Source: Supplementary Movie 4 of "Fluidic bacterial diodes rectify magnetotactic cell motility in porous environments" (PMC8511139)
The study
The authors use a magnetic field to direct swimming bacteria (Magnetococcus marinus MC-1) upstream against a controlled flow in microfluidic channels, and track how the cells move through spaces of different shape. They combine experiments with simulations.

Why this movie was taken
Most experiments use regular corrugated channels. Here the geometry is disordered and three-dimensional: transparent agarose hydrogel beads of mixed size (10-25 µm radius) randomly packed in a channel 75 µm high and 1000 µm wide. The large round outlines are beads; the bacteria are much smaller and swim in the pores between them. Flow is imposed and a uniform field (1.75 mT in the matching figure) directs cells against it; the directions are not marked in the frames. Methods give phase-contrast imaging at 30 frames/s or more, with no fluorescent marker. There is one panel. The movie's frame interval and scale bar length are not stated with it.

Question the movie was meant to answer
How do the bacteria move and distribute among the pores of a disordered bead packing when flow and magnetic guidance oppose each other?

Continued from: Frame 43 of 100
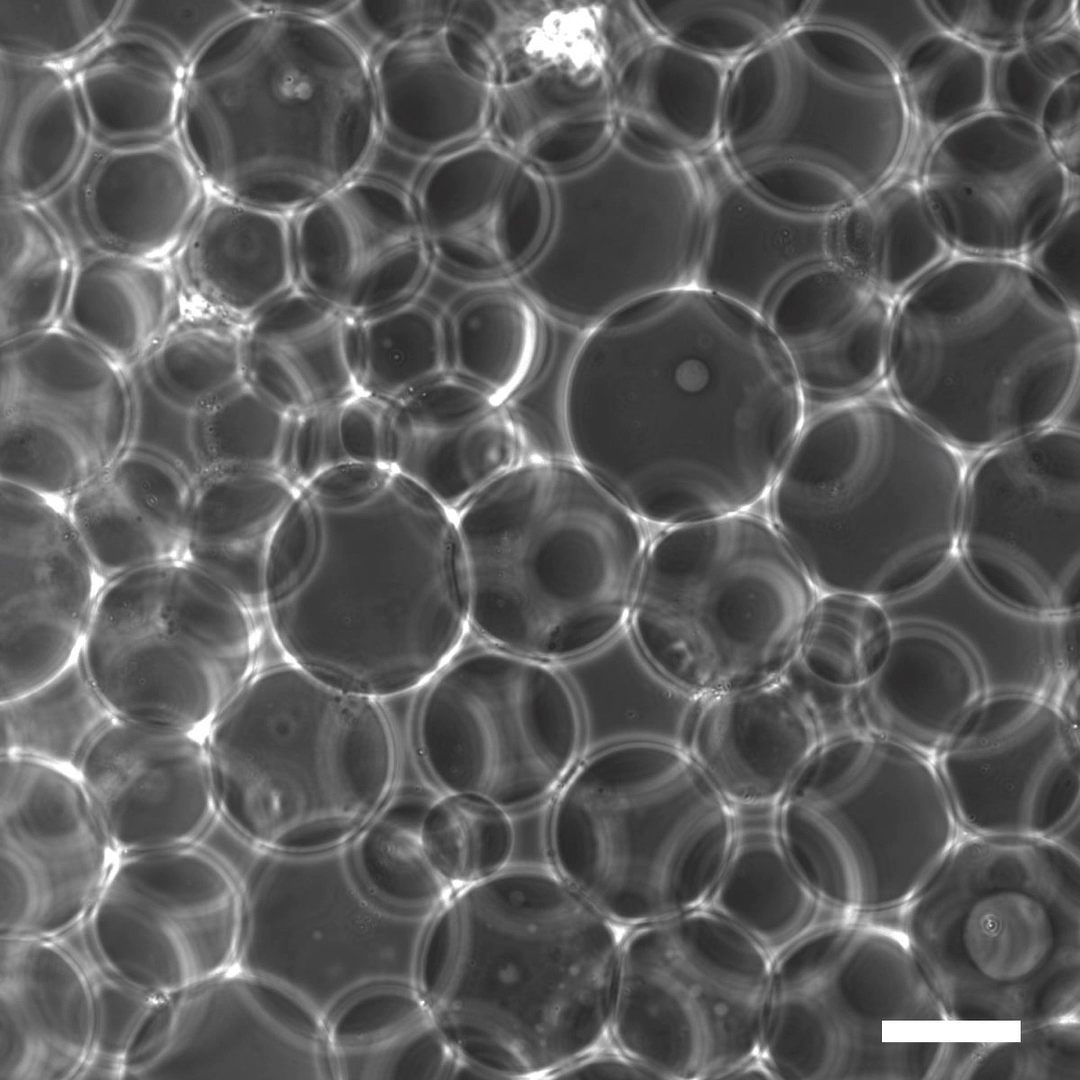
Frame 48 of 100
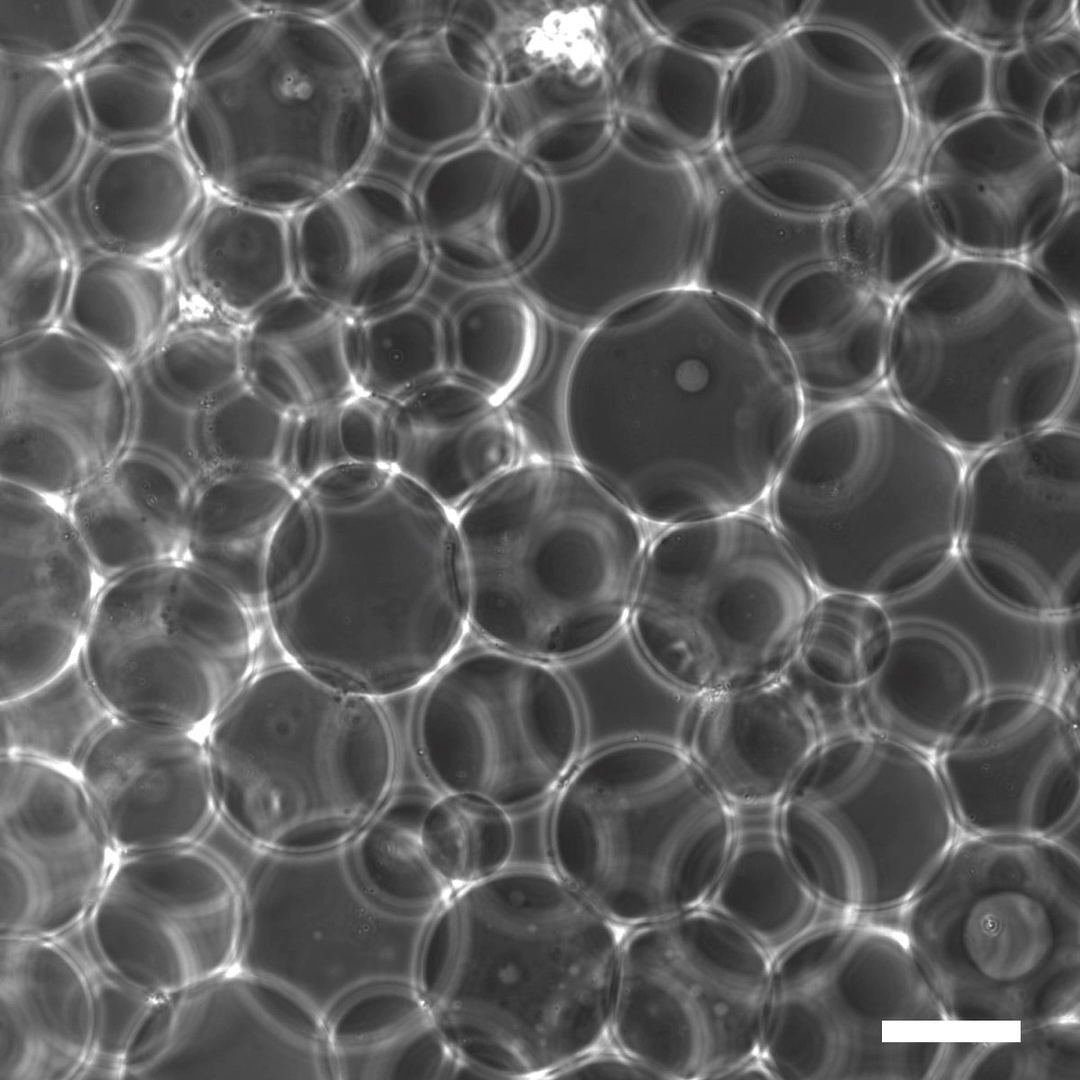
The MC-1 cells keep circulating, and no pocket fills or clears in this interval. In the wide pore near the lower edge three to five cells stay clustered; they had not left, so their sharper look is a change of depth or spacing. In the gap beside the far-side row, cells move out of and back toward the group, one sharpening as it comes into focus.

Beside the small bead in the crowded region, the lower-end group briefly sends one or two cells outward from the margin, while the upper-end group stays compact. The single cell at the largest bead has almost completed its loop, returning to the fixed dark speck about forty frames after leaving it. Circuits of this kind would be hard to explain by loose adhesion.

A new cell enters the central gap on the same side as the earlier one and again heads for the dense group at the bead junction. The dark speck over the overlapping beads continues to jitter within its pocket. Upstream progress remains unresolved.

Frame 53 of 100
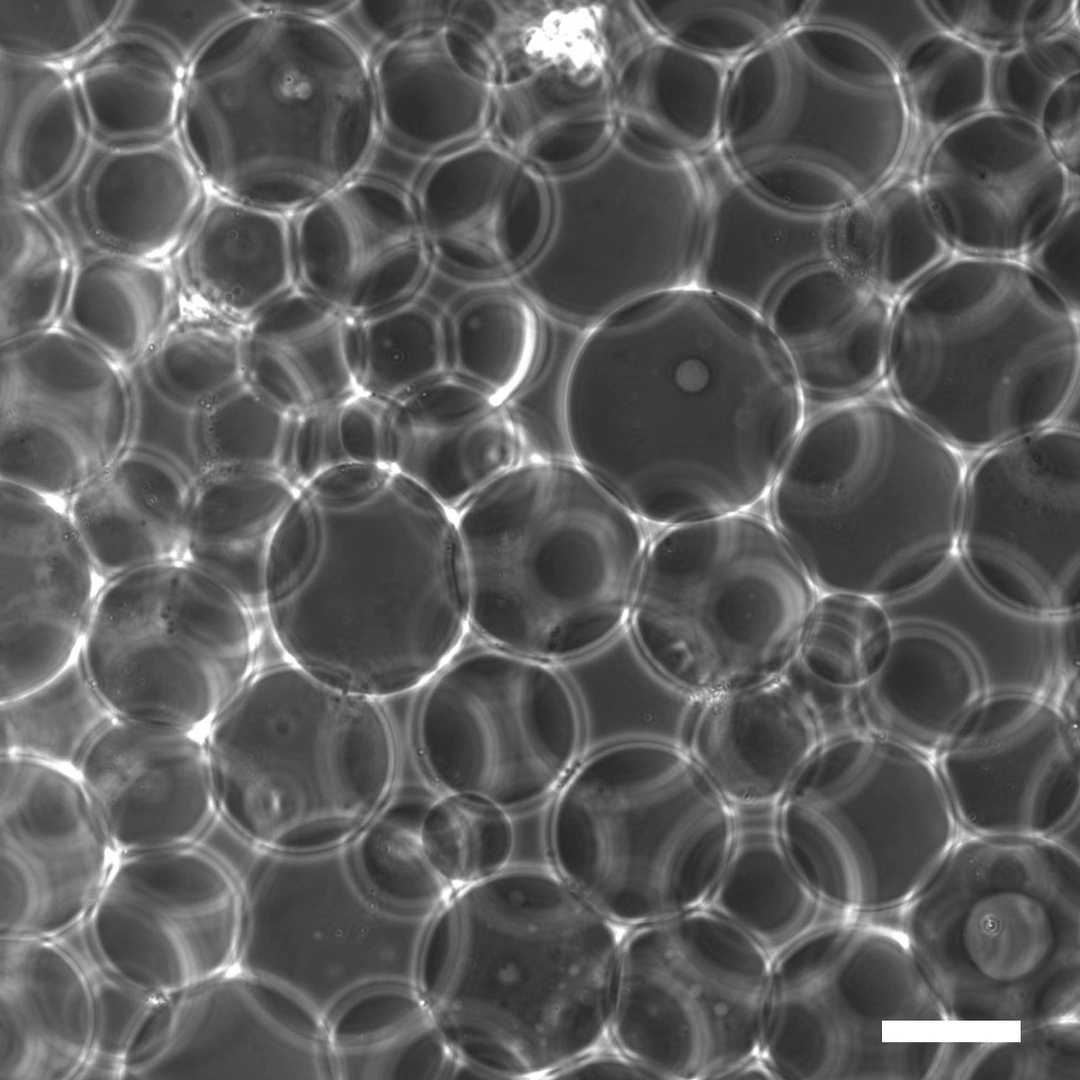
In the wide pore near the lower edge, MC-1 cells that were already present now spread out: two peel away from the group toward the same side, which produces the short string across the pore. The string is therefore the group unfolding along a shared path, not a run of new arrivals. Cells that start from the same slow region and are turned by the same shear should follow similar routes.

In the gap beside the far-side row, one cell hangs near the outer end of its excursion, its ring sharpening and blurring as it changes depth. The cell crossing the central gap is part-way to the dense group at the bead junction, and the cell that escaped the far-side group continues along the next bead margin.

The single cell at the largest bead has finished its long loop and starts a new one close to the fixed speck. The two groups beside the small bead only reshuffle, and the dark speck over the overlapping beads ends close to where it began. Flow direction is still unknown, so upstream progress remains unresolved.

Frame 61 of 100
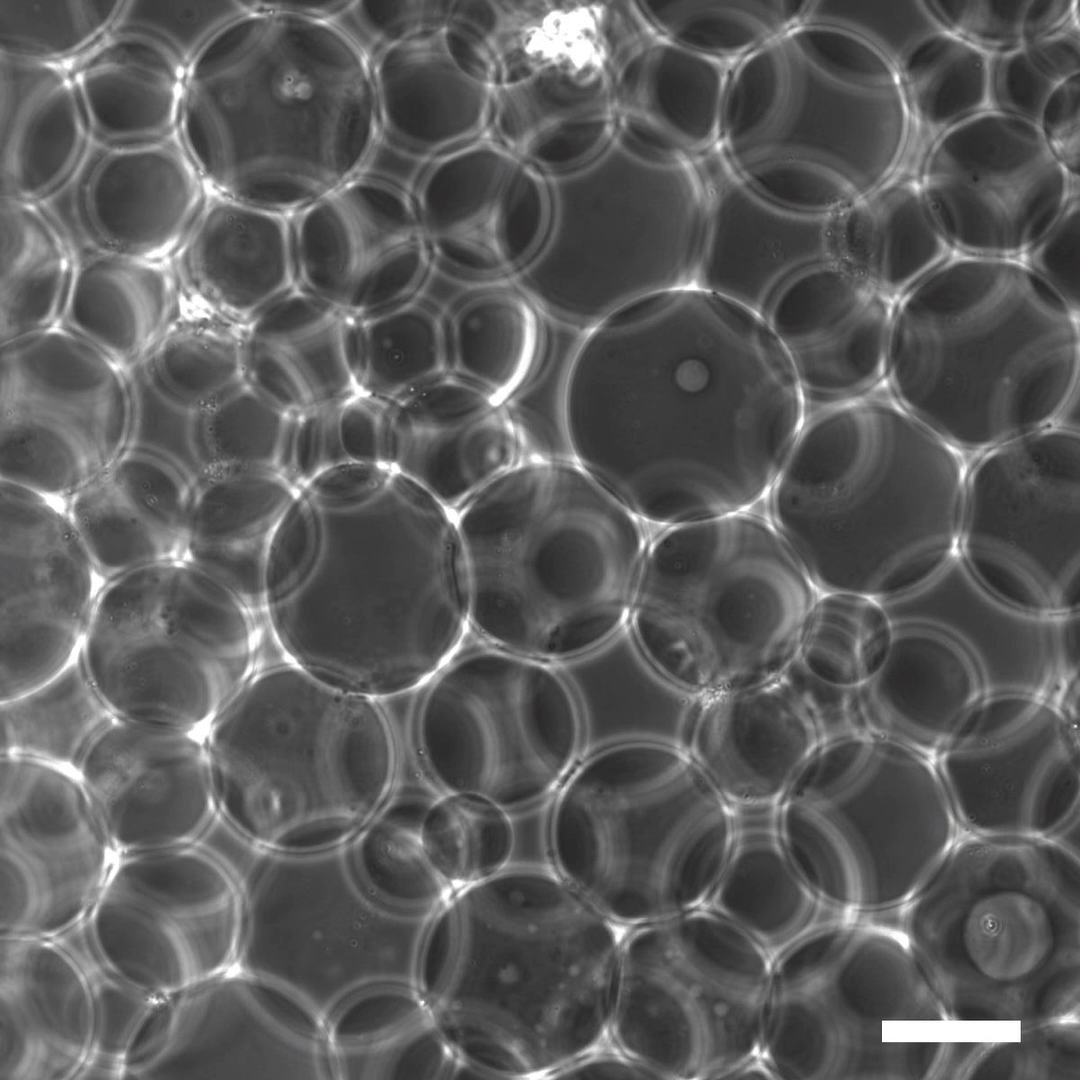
The MC-1 cells have not cleared from the wide pore near the lower edge: the two that peeled away drift slowly to the outer side, the others stay in the group, and about five are still present. Their rings fade as they change depth, leaving a fixed spot nearby as the most obvious mark. In the gap beside the far-side row, two or three cells now hover together.

The cell in the central gap has moved on and reached the dense group at the bead junction. It is the second cell seen to enter that pocket by the same route, so some pockets capture cells repeatedly along a preferred path through the packing.

In the crowded region, a cell travels along the bead edge back toward the bright clump, where a busy group keeps rearranging; contacts there are part of a lasting group and not brief visits. The two groups beside the small bead persist. The dark speck over the overlapping beads shifts by a cell diameter or two, again within its pocket. Upstream progress remains unresolved.

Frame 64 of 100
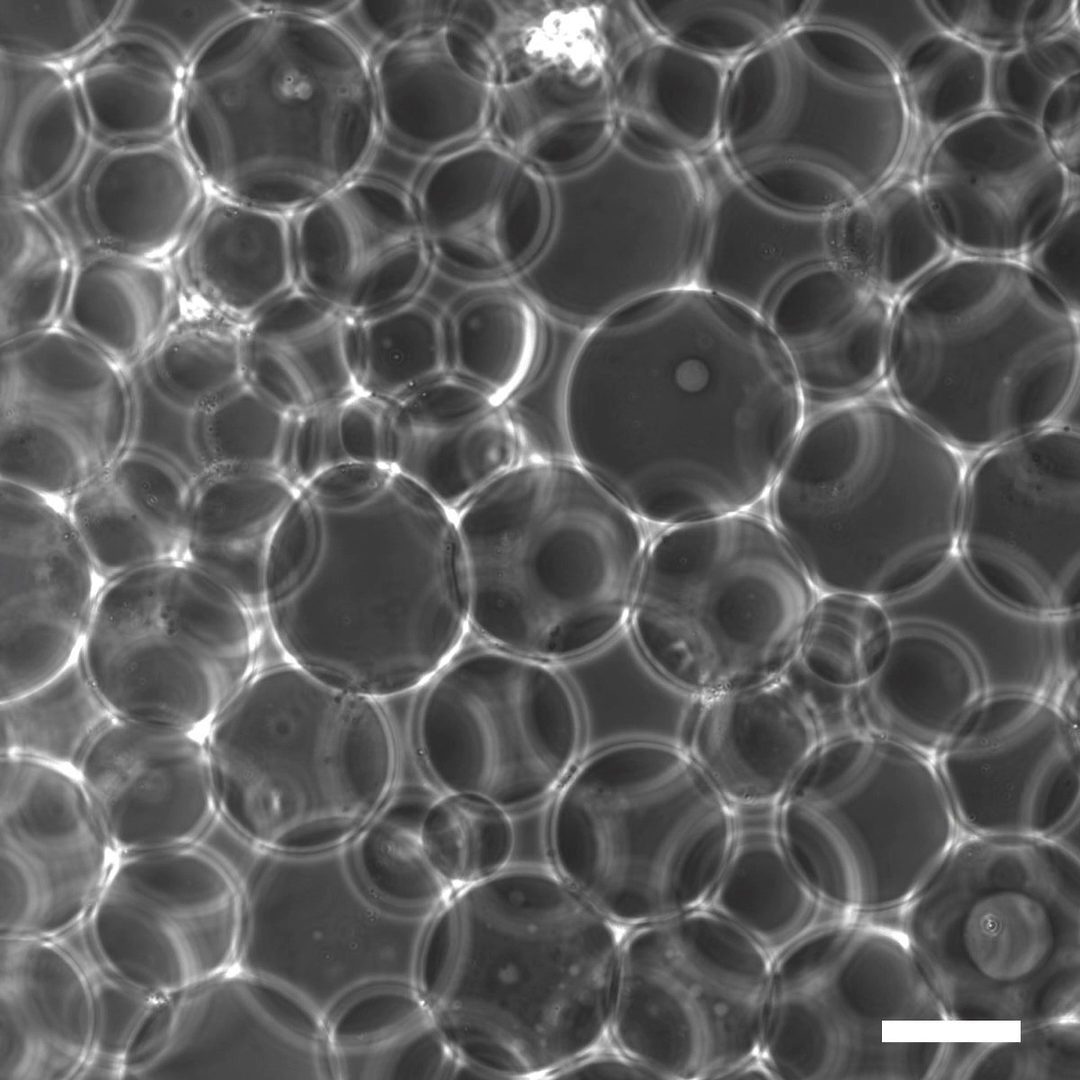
Over only three frames the MC-1 cells make small steps along paths already under way, with no visible net filling or clearing. About five cells still occupy the wide pore near the lower edge, two of them near the outer end of their excursion, and the gap beside the far-side row still holds at least one clear cell and fainter ones. Both pores were occupied before, so these are residents and not newcomers.

The granular patch where the large bead in the crowded region meets its lower neighbour is one of the busiest pockets in the field: many cells overlap there and shift at every frame without dispersing. Bead contacts probably combine slow fluid with a nearby fast stream, so that cells turned out by shear can swim back in. The groups at either end of the small bead's margin behave in the same way on a smaller scale.

The dark speck over the overlapping beads moves less than a cell diameter net. Upstream progress remains unresolved.

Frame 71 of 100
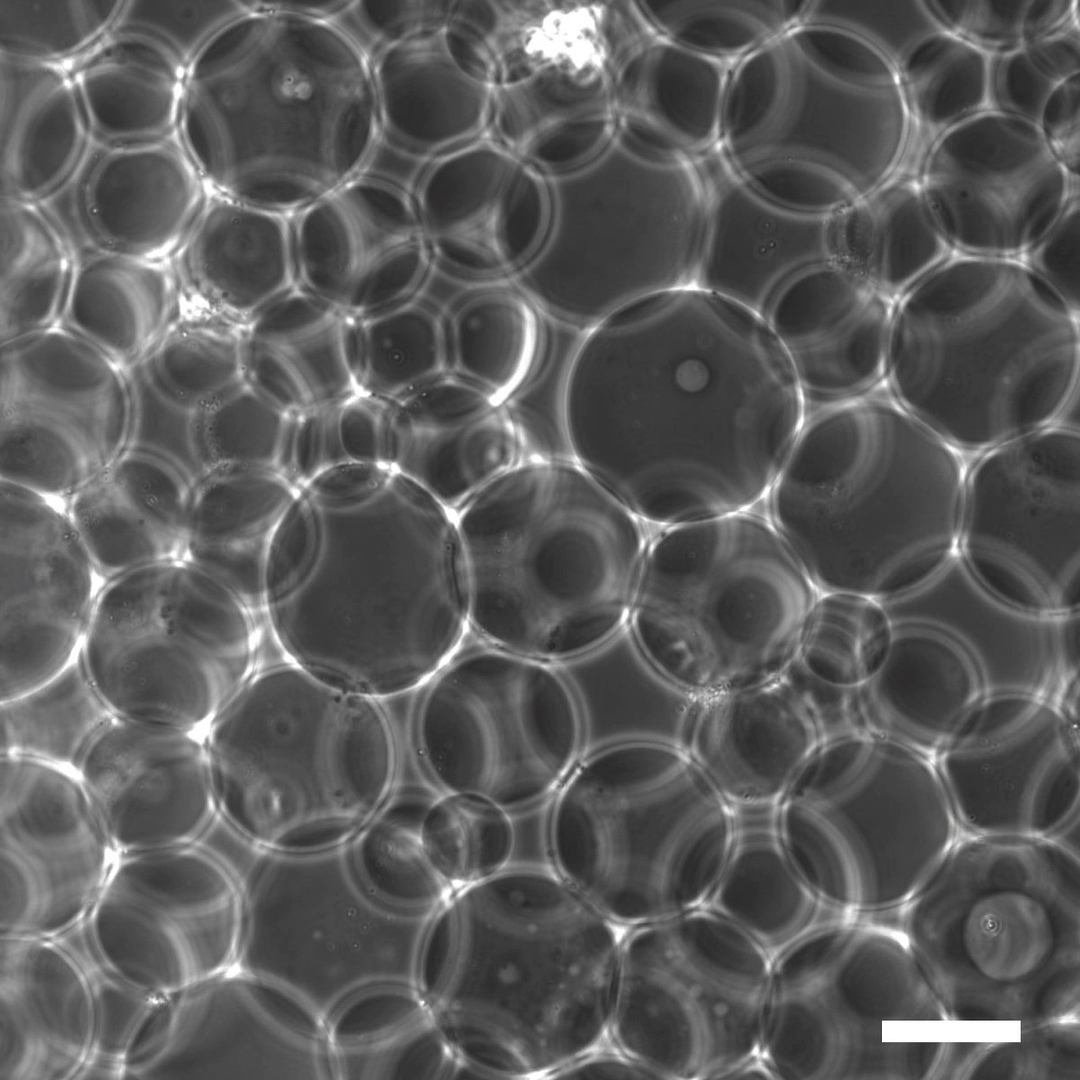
One MC-1 cell changes pocket in this interval: it leaves the busy group beneath the large bead in the crowded region and moves along a bead edge toward a small pocket that had held a single circulating cell. The pocket is about to become shared, so capture can add cells one at a time.

In the gap beside the far-side row, two or three cells that had been hovering there draw together into a compact trio. In the wide pore near the lower edge, the five or six residents spread around the pore, with several coming into sharp focus. Neither change needs new arrivals: the same cells bunch and spread as they circulate.

The cell that escaped the far-side group is still moving along the next bead margin, now well away from its origin. The groups beside the small bead only reshuffle, and the dark speck over the overlapping beads moves about a cell diameter. Thrust, flow and shear in near balance remain the likeliest reason for the persistence. Upstream progress remains unresolved.

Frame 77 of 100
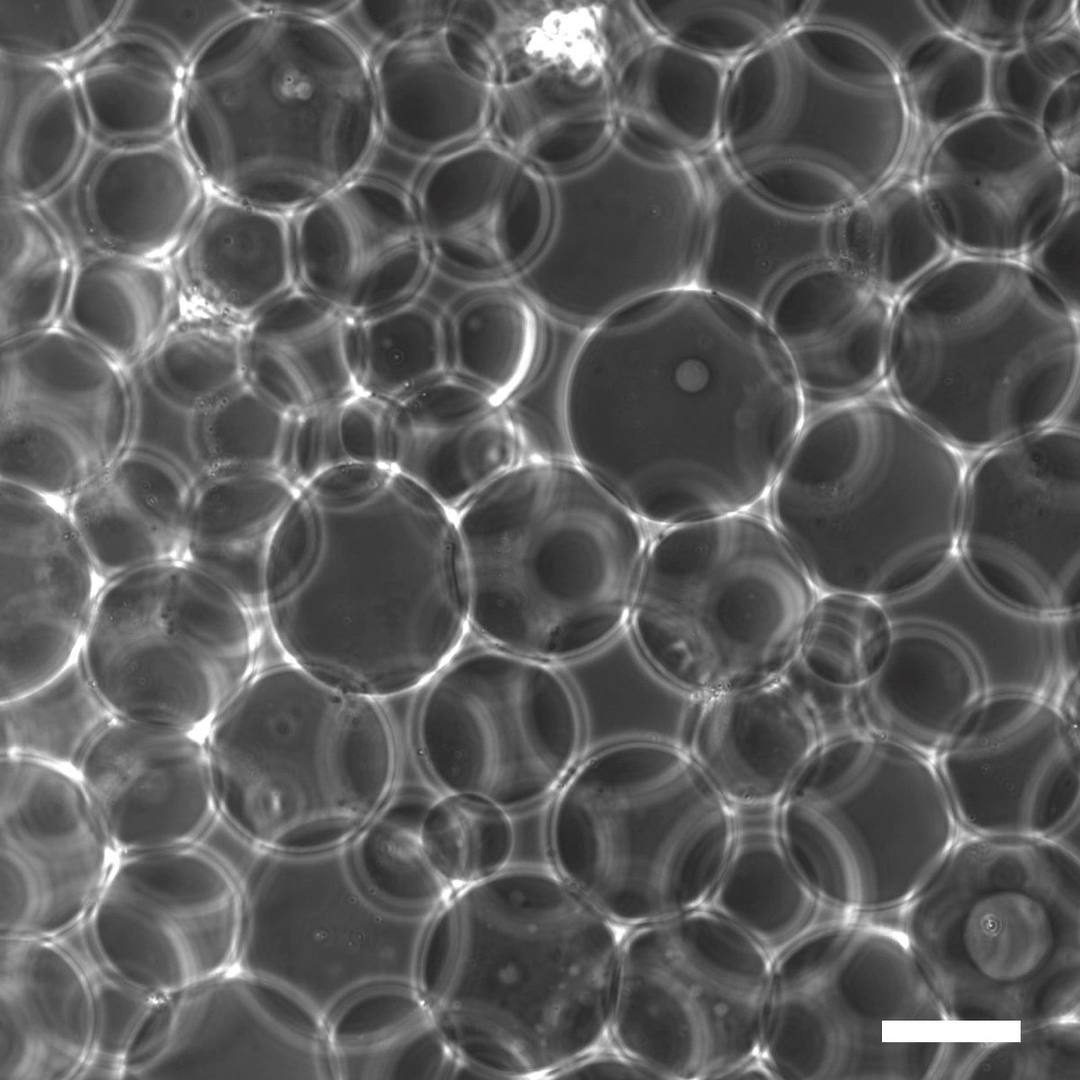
The newly arrived MC-1 cell and the original resident now circulate together in the small pocket below the large bead of the crowded region, so one pocket has gained a cell and kept it. Sharing does not displace the first cell, at least at this low number.

In the gap beside the far-side row, the compact trio opens out, with one cell following the lower side of the gap back toward the group, the same route that a cell took at the start of the movie. In the wide pore near the lower edge, about five cells are strung around an open ring, some sharp and some blurred by depth. The clusters have therefore loosened, not departed.

The two groups beside the small bead persist with small rearrangements. The dark speck over the overlapping beads shifts about two cell diameters, the usual range of its wandering. Repeated use of the same curved path supports a flow-shaped orbit in each pocket over random jostling, although the flow itself is not seen. Upstream progress remains unresolved.

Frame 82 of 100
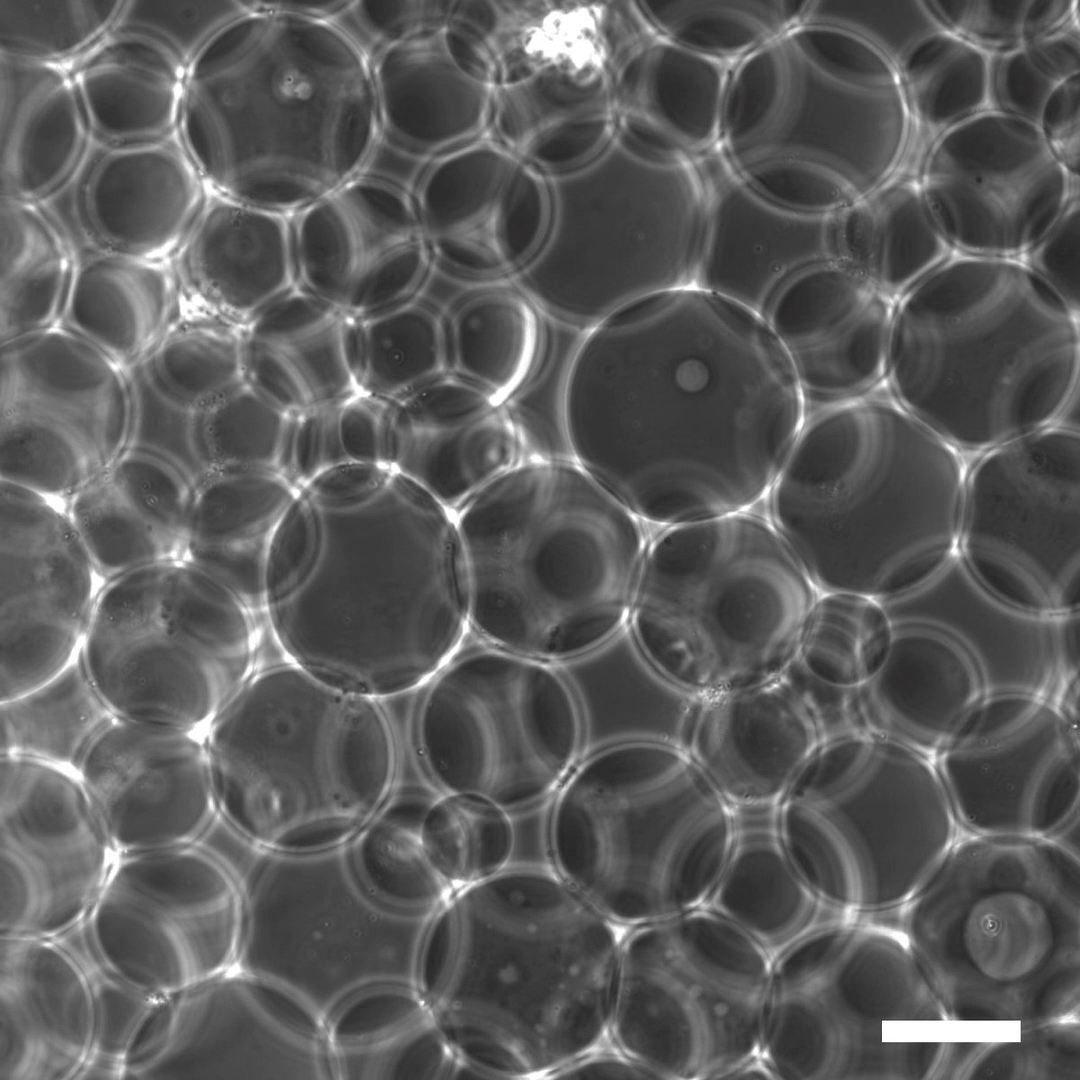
The MC-1 cells keep to their orbits, and the open pores have not thinned out: about five or six cells still move in the wide pore near the lower edge, several blurred because they are out of focus. In the gap beside the far-side row, about three cells remain, one of them continuing along the lower side toward the group. Changes from ring to compact spot mark movement in depth, as expected in this three-dimensional packing.

The two cells sharing the small pocket below the large bead in the crowded region stay together. The groups beside the small bead reshuffle without moving away, and the dark speck over the overlapping beads takes small steps within its pocket. The escaped cell is still travelling along the bead margin beyond the gap.

These pockets together hold most of the visible motion, while pore space between them is mostly empty. Cells are thus retained by position in the packing, not by sticking, with only occasional transfers. Upstream progress remains unresolved.

